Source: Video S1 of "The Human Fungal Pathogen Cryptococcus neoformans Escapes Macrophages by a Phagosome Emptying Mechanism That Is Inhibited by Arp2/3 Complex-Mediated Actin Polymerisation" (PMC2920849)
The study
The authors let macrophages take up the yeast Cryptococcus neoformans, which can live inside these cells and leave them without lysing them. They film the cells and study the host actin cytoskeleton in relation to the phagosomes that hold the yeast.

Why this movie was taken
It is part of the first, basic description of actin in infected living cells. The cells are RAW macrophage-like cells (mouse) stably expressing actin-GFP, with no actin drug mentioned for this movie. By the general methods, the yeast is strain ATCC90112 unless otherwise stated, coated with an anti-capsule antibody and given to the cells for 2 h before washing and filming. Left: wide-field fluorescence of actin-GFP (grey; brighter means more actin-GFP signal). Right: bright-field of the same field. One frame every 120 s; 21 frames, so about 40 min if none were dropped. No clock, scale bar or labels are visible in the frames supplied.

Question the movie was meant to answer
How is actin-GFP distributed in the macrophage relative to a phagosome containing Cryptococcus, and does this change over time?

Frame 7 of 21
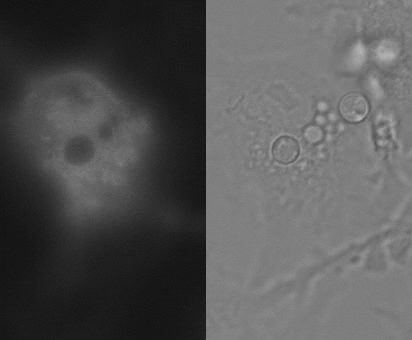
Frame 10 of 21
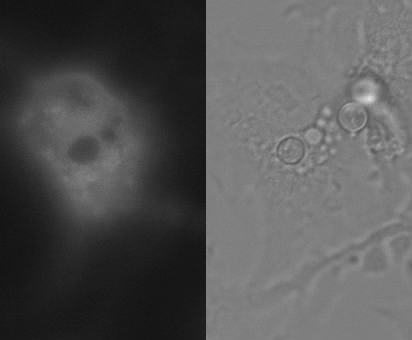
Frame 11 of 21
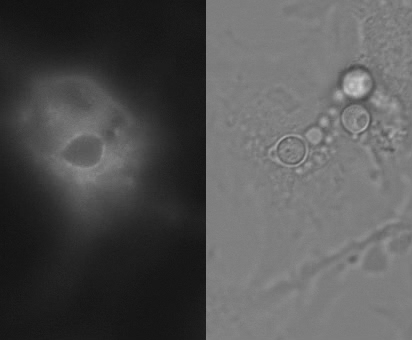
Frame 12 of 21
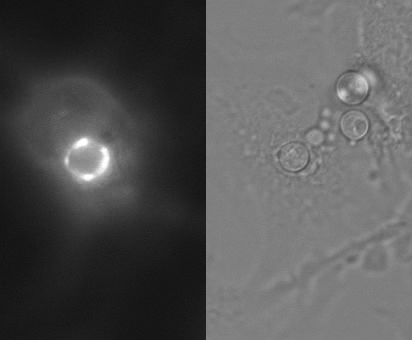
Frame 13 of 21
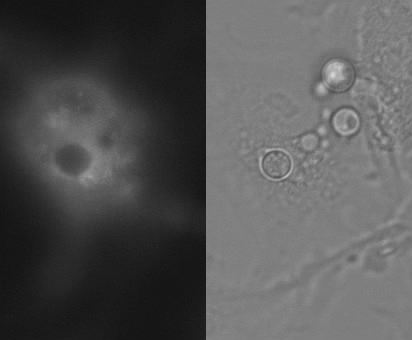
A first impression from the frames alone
The phagosome deforms about 6 min before any actin rim is visible, then swells as the rim appears. Seen: from frame 8 the actin-GFP gap is elongated away from the vacuole while the yeast stays round and no rim is visible; in frame 11 the gap is a larger teardrop with a rim. Inference: a membrane event (docking or fusion of a vesicle, pulling, or early damage) precedes actin and could be part of the trigger. The notes tie swelling to flash onset but do not use the earlier deformation as a possible precursor.

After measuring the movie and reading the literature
Yeast compartment stretches slightly before its actin flash
In the one flash that could be followed in this film, the space around a swallowed yeast became slightly oval about six minutes before an actin coat showed, but the same space stretched again later with no flash before the film ended, so the stretch is not shown to trigger the flash.

A yeast sits in a membrane compartment inside a macrophage, seen as a dark gap in the actin-GFP signal. The claim is that this gap deforms about 6 min before an actin rim and that the deformation may help trigger the flash. The tests that would settle a trigger (many flashes, phagosomes that never flash, a membrane marker, a damage reporter) cannot be run here, and the two partial tests went against it.

What is seen, in 1 phagosome and 1 flash, is a small change of shape. The axis ratio is 1.06-1.13 in frames 1-7 and 1.26-1.31 in all of frames 8-10, at three thresholds, while the yeast stays round and sharp. Rim contrast is not raised in those three frames and rises in frames 11 and 12.

Two parts of the description need narrowing. Gap area in frames 8-10 stays within its earlier spread, and swelling at frame 11 depends on the edge measure: hardly any by half-maximum, about 2 px in radius by gradient. The stretch lies on both sides of the yeast in frames 8-10; only frame 11 is strongly one-sided.

The first test against a trigger is in the same film. The gap elongates again to 1.40-1.45 in frames 17-19 and bright-field shows the lobe independently, yet no rim appears through frame 21. My earlier value of 1.71 was a segmentation leak and is withdrawn. The follow-up is only about 10 min and the phagosome has just flashed, so this argues against sufficiency at the proposed delay and does not exclude a role. The second is Video S2: in 1 of 1 other measurable flash the gap stays round, 1.02-1.08, though its rim onset is not clean.

The cause is untested. I favour remodelling of a loose vacuole as the yeast shifts about 5 px within it, at about 50%. A docking vesicle or membrane bulge is close behind, because a lobe persists in bright-field.

The paper prints the teardrop frame in Figure 1A without comment, shows one fixed flashing phagosome drawn out on one side in Figure S3A, and proposes permeabilisation as the stimulus. The nearest other work opened links stretch of Candida phagosomes to calcium release and lysosome insertion. What remains new is three slightly oval frames before one flash. Interest is low.

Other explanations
1. A small vesicle or membrane bulge docking or fusing at the left end (about 35%). For: lobe in both channels at frame 11 and a lobe attached to the yeast halo in frames 14-21. Against: no resolved lobe or area step in frames 8-10. If present, an overlapping vesicle is the finder's own refuting condition.
2. Early damage or a true trigger precursor (about 6%). For: it precedes the rim by three frames, and the paper finds dextran loss before flashes. Against: the later stretch without a flash and round S2. In its favour, the later stretch is followed for only 10 min and a phagosome may be refractory after a flash; S2 is one other case.
3. Focus or tilt change in wide-field (about 6%). For: gap edges carry out-of-focus light. Against: yeast radius and sharpness unchanged.
4. Faint or short-lived actin before frame 11 (about 3%). Against: contrast not raised in 3 of 3 frames; brief actin between 2 min frames is untestable.

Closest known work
Nearest: PMC2920849 (opened; the source): permeabilisation precedes flashes, and the teardrop frame is printed. Left as new: only the oval shape in the three frames before it, in 1 phagosome. PMC7713255 (opened in part): commentary on Candida phagosomes that stretch, release calcium and insert lysosomes; same idea that stretch precedes a membrane response, but driven by hyphal growth and not tied to an actin flash. PMC10581180 (opened in part): repair proteins on expanding Candida phagosomes and F-actin rings that fold hyphae; different fungus and timing. PMC1988836 (opened in part): spacious Cryptococcus phagosomes and large vacuoles after extrusion; no pre-flash shape. PMC12111861 (opened, no match for flash or deform). PMC7416114 (title and abstract opening only): lipid change precedes rupture of bacterial vacuoles. No retrieved title or abstract reported elongation before an actin flash (searches 24-27, 32-34), which is weak evidence.

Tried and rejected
Withdrawn from my first version: ratios of 1.65-1.71 in frames 20-21, because the outline leaks beyond the lobe; the high 135-degree sector in those frames follows the same leak. Frame 13 also has a bright patch beside the gap, left from the flash. Swelling as the pre-rim change: area not beyond earlier spread. Yeast moving toward the vacuole as the cause: distance in frames 8-10 (26.8-28.8 px) is at or just below the earlier range 26.9-31.8, so not distinct. S9 as a test of swelling: looks larger by eye at frame 9, no increase by fixed profile, increase by threshold with merged neighbours; undecided. S2 before frame 6: segmentation failed; from frame 6 its shell reading is already above cytoplasm (1.65) and includes cell cortex, so its rim onset is not clean, and its size step may be a focal change. A check after frame 11 was mistracked and discarded; frame 12 was not measured for shape.

